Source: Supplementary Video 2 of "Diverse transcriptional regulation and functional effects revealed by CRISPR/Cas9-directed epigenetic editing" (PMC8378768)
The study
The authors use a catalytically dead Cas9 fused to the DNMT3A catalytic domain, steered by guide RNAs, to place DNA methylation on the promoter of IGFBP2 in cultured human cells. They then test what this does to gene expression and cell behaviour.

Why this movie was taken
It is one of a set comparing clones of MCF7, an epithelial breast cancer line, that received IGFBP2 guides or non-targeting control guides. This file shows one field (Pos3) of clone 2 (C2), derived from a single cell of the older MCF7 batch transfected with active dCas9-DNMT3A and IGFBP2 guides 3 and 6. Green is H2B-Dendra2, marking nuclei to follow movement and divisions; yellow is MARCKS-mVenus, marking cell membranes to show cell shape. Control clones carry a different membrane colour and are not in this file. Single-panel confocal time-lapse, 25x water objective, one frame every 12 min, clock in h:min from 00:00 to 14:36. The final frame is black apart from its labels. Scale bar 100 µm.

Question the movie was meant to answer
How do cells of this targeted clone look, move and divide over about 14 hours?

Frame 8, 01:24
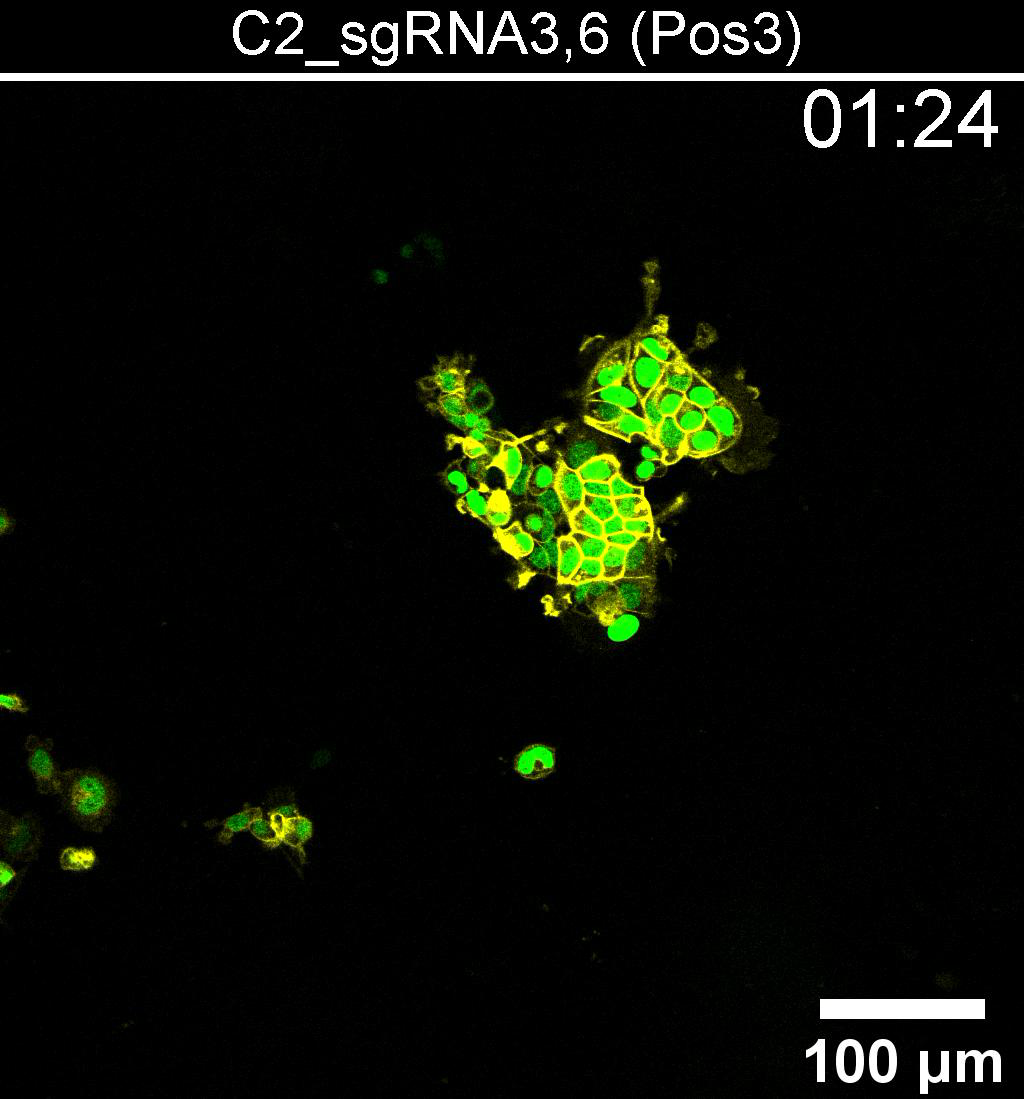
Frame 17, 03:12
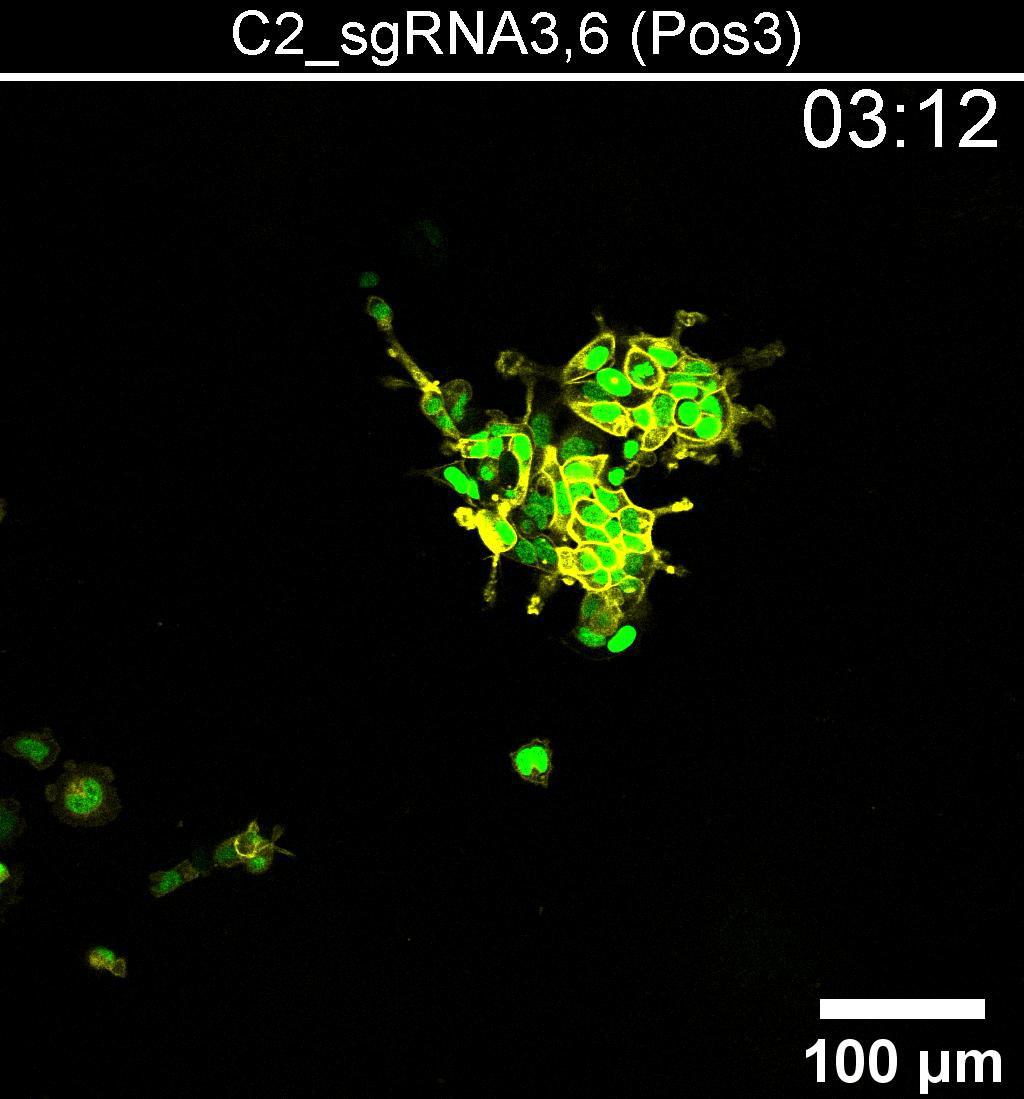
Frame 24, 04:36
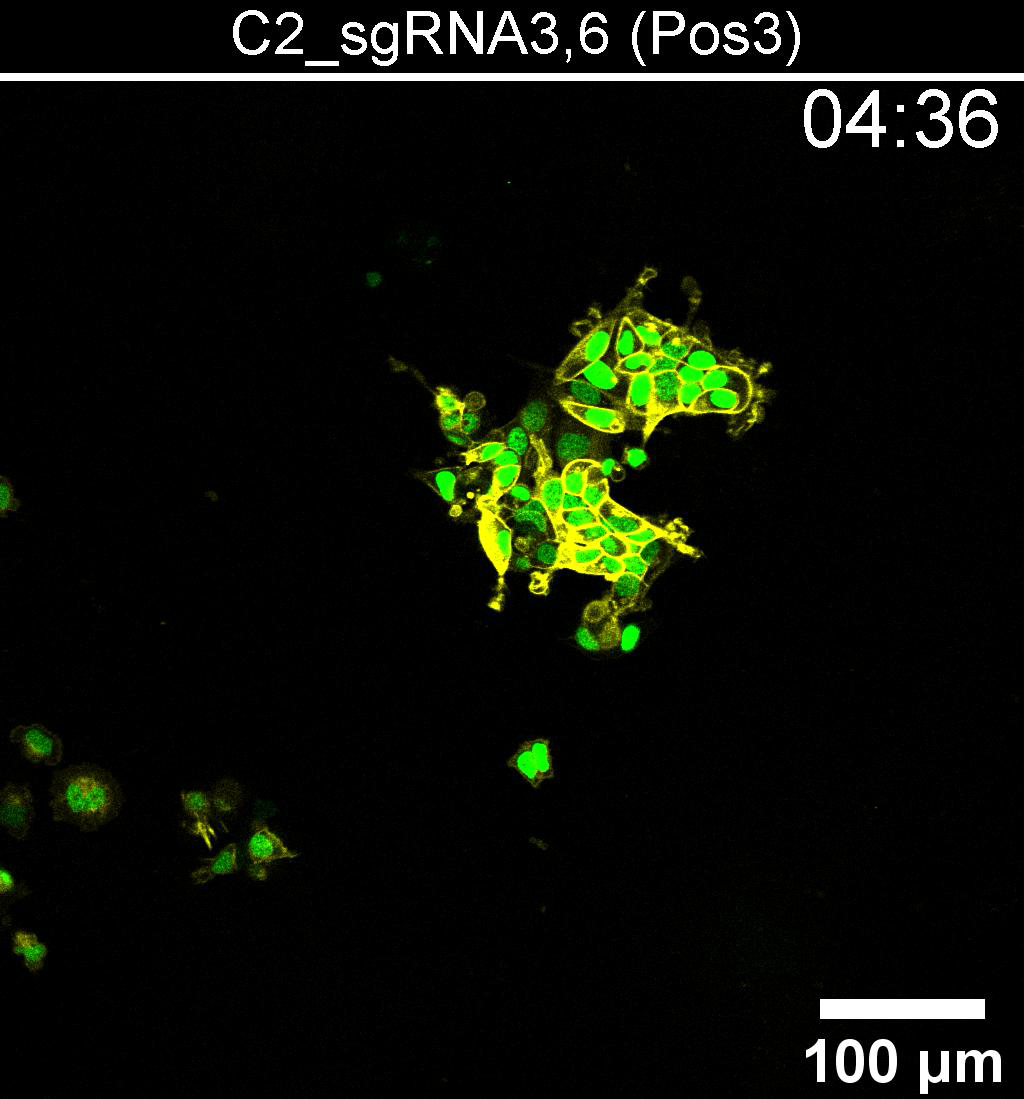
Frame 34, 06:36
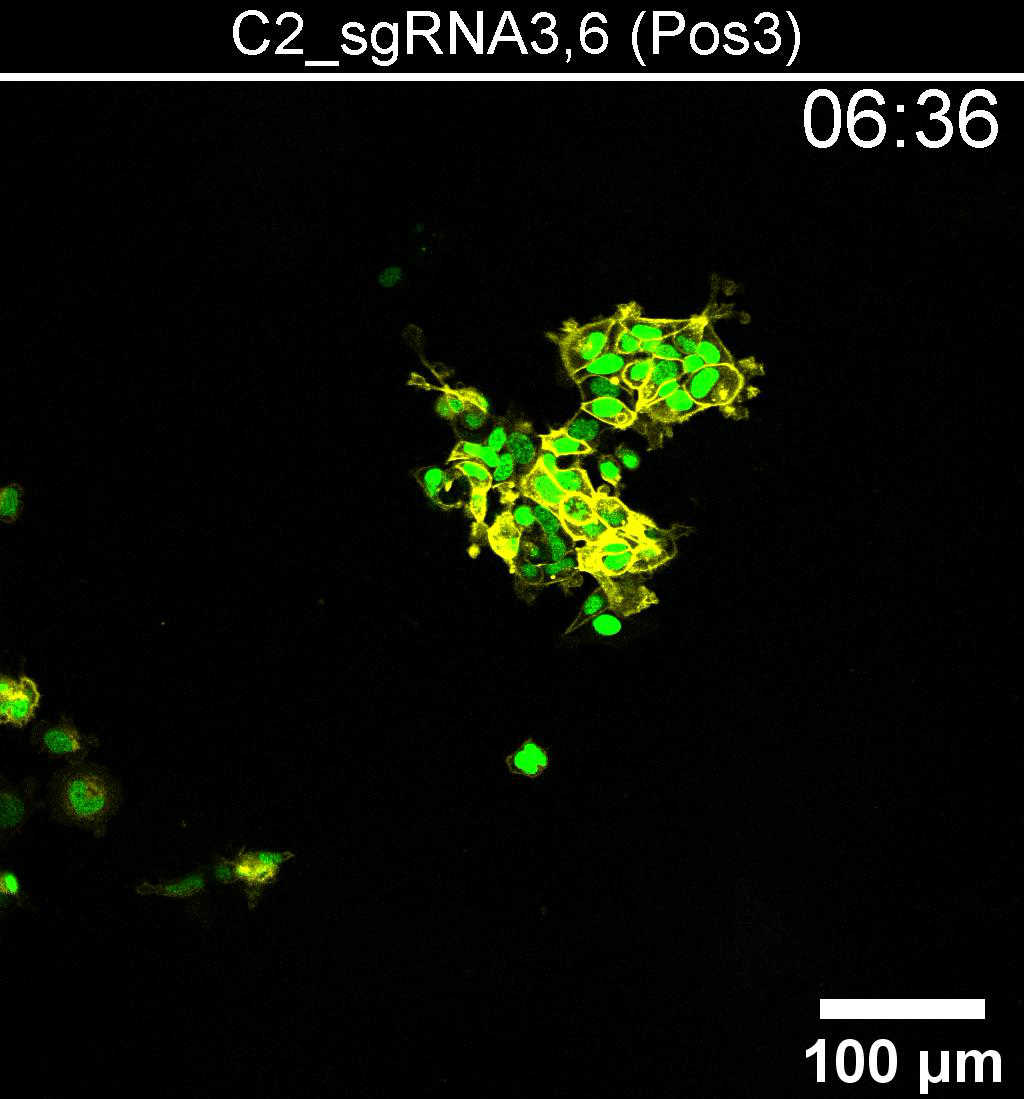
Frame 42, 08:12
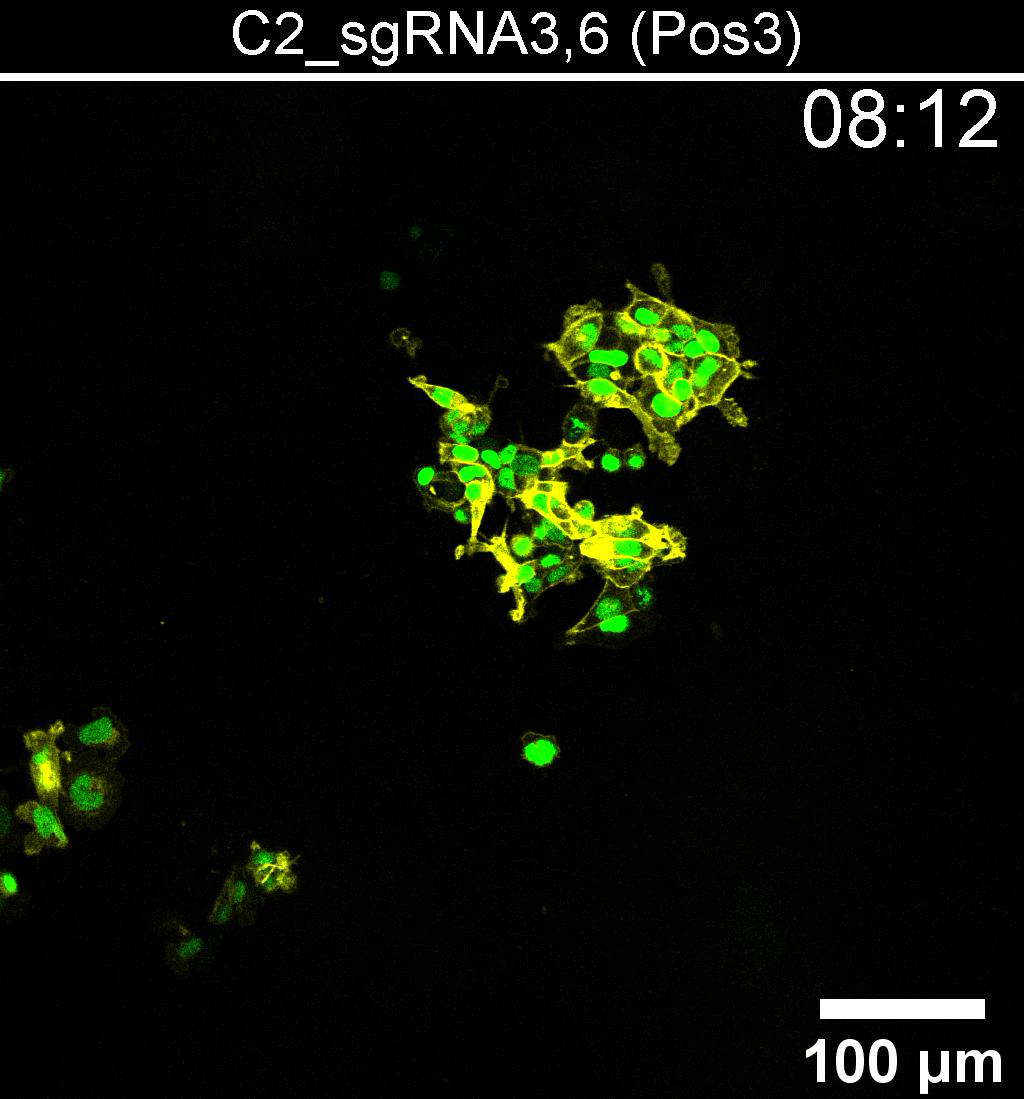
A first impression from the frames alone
The colony breaks up like a dewetting sheet: it loses spread area, opens holes, thins at necks and gathers into compact islands. The notes treat the tears one by one. Over the whole movie they form a sequence: the broad thin lamellipodium is lost after 01:24, holes open (03:48, 05:12, 07:36), bands narrow into necks (10:24 to 13:24), and the pieces end as compact islands with bright, crowded borders at 14:24. Active dewetting, where contraction and cohesion overcome spreading on the substrate, is known in other epithelial sheets. It would explain why borders within groups hold while the footprint fragments, with no loss of cell-cell adhesion needed. The cause here is inferred: weak matrix adhesion (IGFBP2 is linked to integrins in other work), raised contractility, phototoxic stress or an unprepared substrate are all possible. Spread area was judged by eye.

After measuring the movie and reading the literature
Edited breast cancer colony tears into three pieces
Over 14 hours one colony of IGFBP2-edited breast cancer cells tore into three groups: all three drew back from the gap, and one clearly also crawled outward, so the cause (a contracting sheet or cells pulling it apart) cannot be decided from this movie.

What would prove dewetting cannot be tested here: there is no thickness, force or inhibitor data. What can be tested gives a mixed answer.

The colony does come apart. One sheet becomes about three groups, and the largest falls from 94% to 54% of the footprint. Footprint drops 23% at five of five thresholds. One thin neck is joined at frame 68 and shows a 26.6 um gap at the next frame, much faster than the cells crawl, so it was probably under tension.

Against the proposed sequence, area stays flat for about eight hours rather than falling after 01:24. Area per detected nucleus is not clearly lower at the end, since detections fall from about 44 to 33; some cells round up or detach and others are probably hidden by bright membrane. The pieces are not rounder.

For it, once the pieces have separated, the edges facing the gap withdraw in three of three pieces. Two of them shrink by 23-34% while their outer edges advance little. The third instead grows by 16-25% and advances by 23-25 um. Although 59% of the final footprint is outside the footprint at 01:24, only 25-28% is outside everything covered in the first eight hours. So retraction and outward crawling are both present, in different pieces.

The other movies do not settle the cause. Targeted clone 10 breaks up, with single cells leaving; targeted clone 5 and the control do not, and both gain area. The control also opens a hole and bay. Outward drift of tracked nuclei is 31 of 44 here, 26 of 32 in clone 5, 7 of 12 in clone 10 and 14 of 28 in the control, so it does not go with break-up. With two of three targeted fields against none of one control, no link to the editing is shown.

The paper reports faster migration and longer protrusions in the targeted clones, and lower CDH1 with higher VIM and TGFB1 in MCF7 clones, but not break-up. IGFBP2 rises in this batch, so weak adhesion from its loss does not fit. MCF7 aggregates are known to dissociate from about eight hours under heregulin, and dewetting-like collapse is known in RAS-transformed MCF10A.

I judge it a real break-up, best called partial scattering with retraction from the tears. Whether active contraction drives it is untested.

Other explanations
(A) Active dewetting as main cause. For: inner edges withdraw in 3 of 3 pieces, pieces 1 and 2 shrink by 23-34% with little outer advance, fast neck rupture, brighter crowded borders late. Against: area flat for 8 h, area per detected nucleus not clearly lower, no rounding, piece 3 grows and advances, 1 of 3 targeted fields spreads, control also opens a hole. Thickness and force untested. About 0.2.
(B) Cells leaving the plane, rounding, dying or piling up. For: detected nuclei fall about 25%, nuclear area 8,149 to 5,028 um2; rounded or detached cells. Against: overlap by saturated membrane gives the same fall. As main cause of break-up about 0.15; likely contributor to area loss.
(C) Phototoxicity or poor substrate. For: no coating statement seen. Against: the control, in the stated same protocol but with another fluorophore, spreads. About 0.08.
(D) Display, focus or drift artefact. Area loss holds at 5 of 5 thresholds; a stationary cell moves within about 8 um horizontally and 13 um vertically, with its blob size changing late, so focus or overlap changes cannot be excluded. About 0.02 for the separation itself.

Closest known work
Nearest: PMC3538754 (opened). Heregulin-treated MCF7 aggregates start to dissociate at about 8 h; untreated cells move but never separate. Same line, similar time scale. Different trigger, and C2 ends as cohesive groups. It also reports looser MCF7 colonies on collagen.
PMC8514103 (opened): RAS-transformed MCF10A on soft patterned gels contract into a 3D aggregate, called reminiscent of active dewetting, with traction data and prevention by ROCK or myosin inhibition. Here there are several pieces and no z or force data.
PMC13469578 (opened passages): model in which holes form spontaneously at low substrate friction.
PMC11908352 (opened passages): wetting as traction against contractile stress; spheroid spreading.
PMC10644524, PMC3698021: only search openings read.
Left as new: only that one field of IGFBP2-edited C2, and one of C10, break up without added factor.

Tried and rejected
My first reading, that outward travel rather than retraction explains the break-up, was narrowed: the edge test shows withdrawal in 3 of 3 pieces and clear advance in 1 of 3. Rejected: early area loss, rounding, bleaching (lone-cell nuclear brightness 206-222), holes special to targeted clones. Not found: lower area per cell; counts are noisy (27-46). C10 frame 22 is smeared and the upper-left cells in frame 67 are dim. The original active-wetting study was not returned by searches and not read.

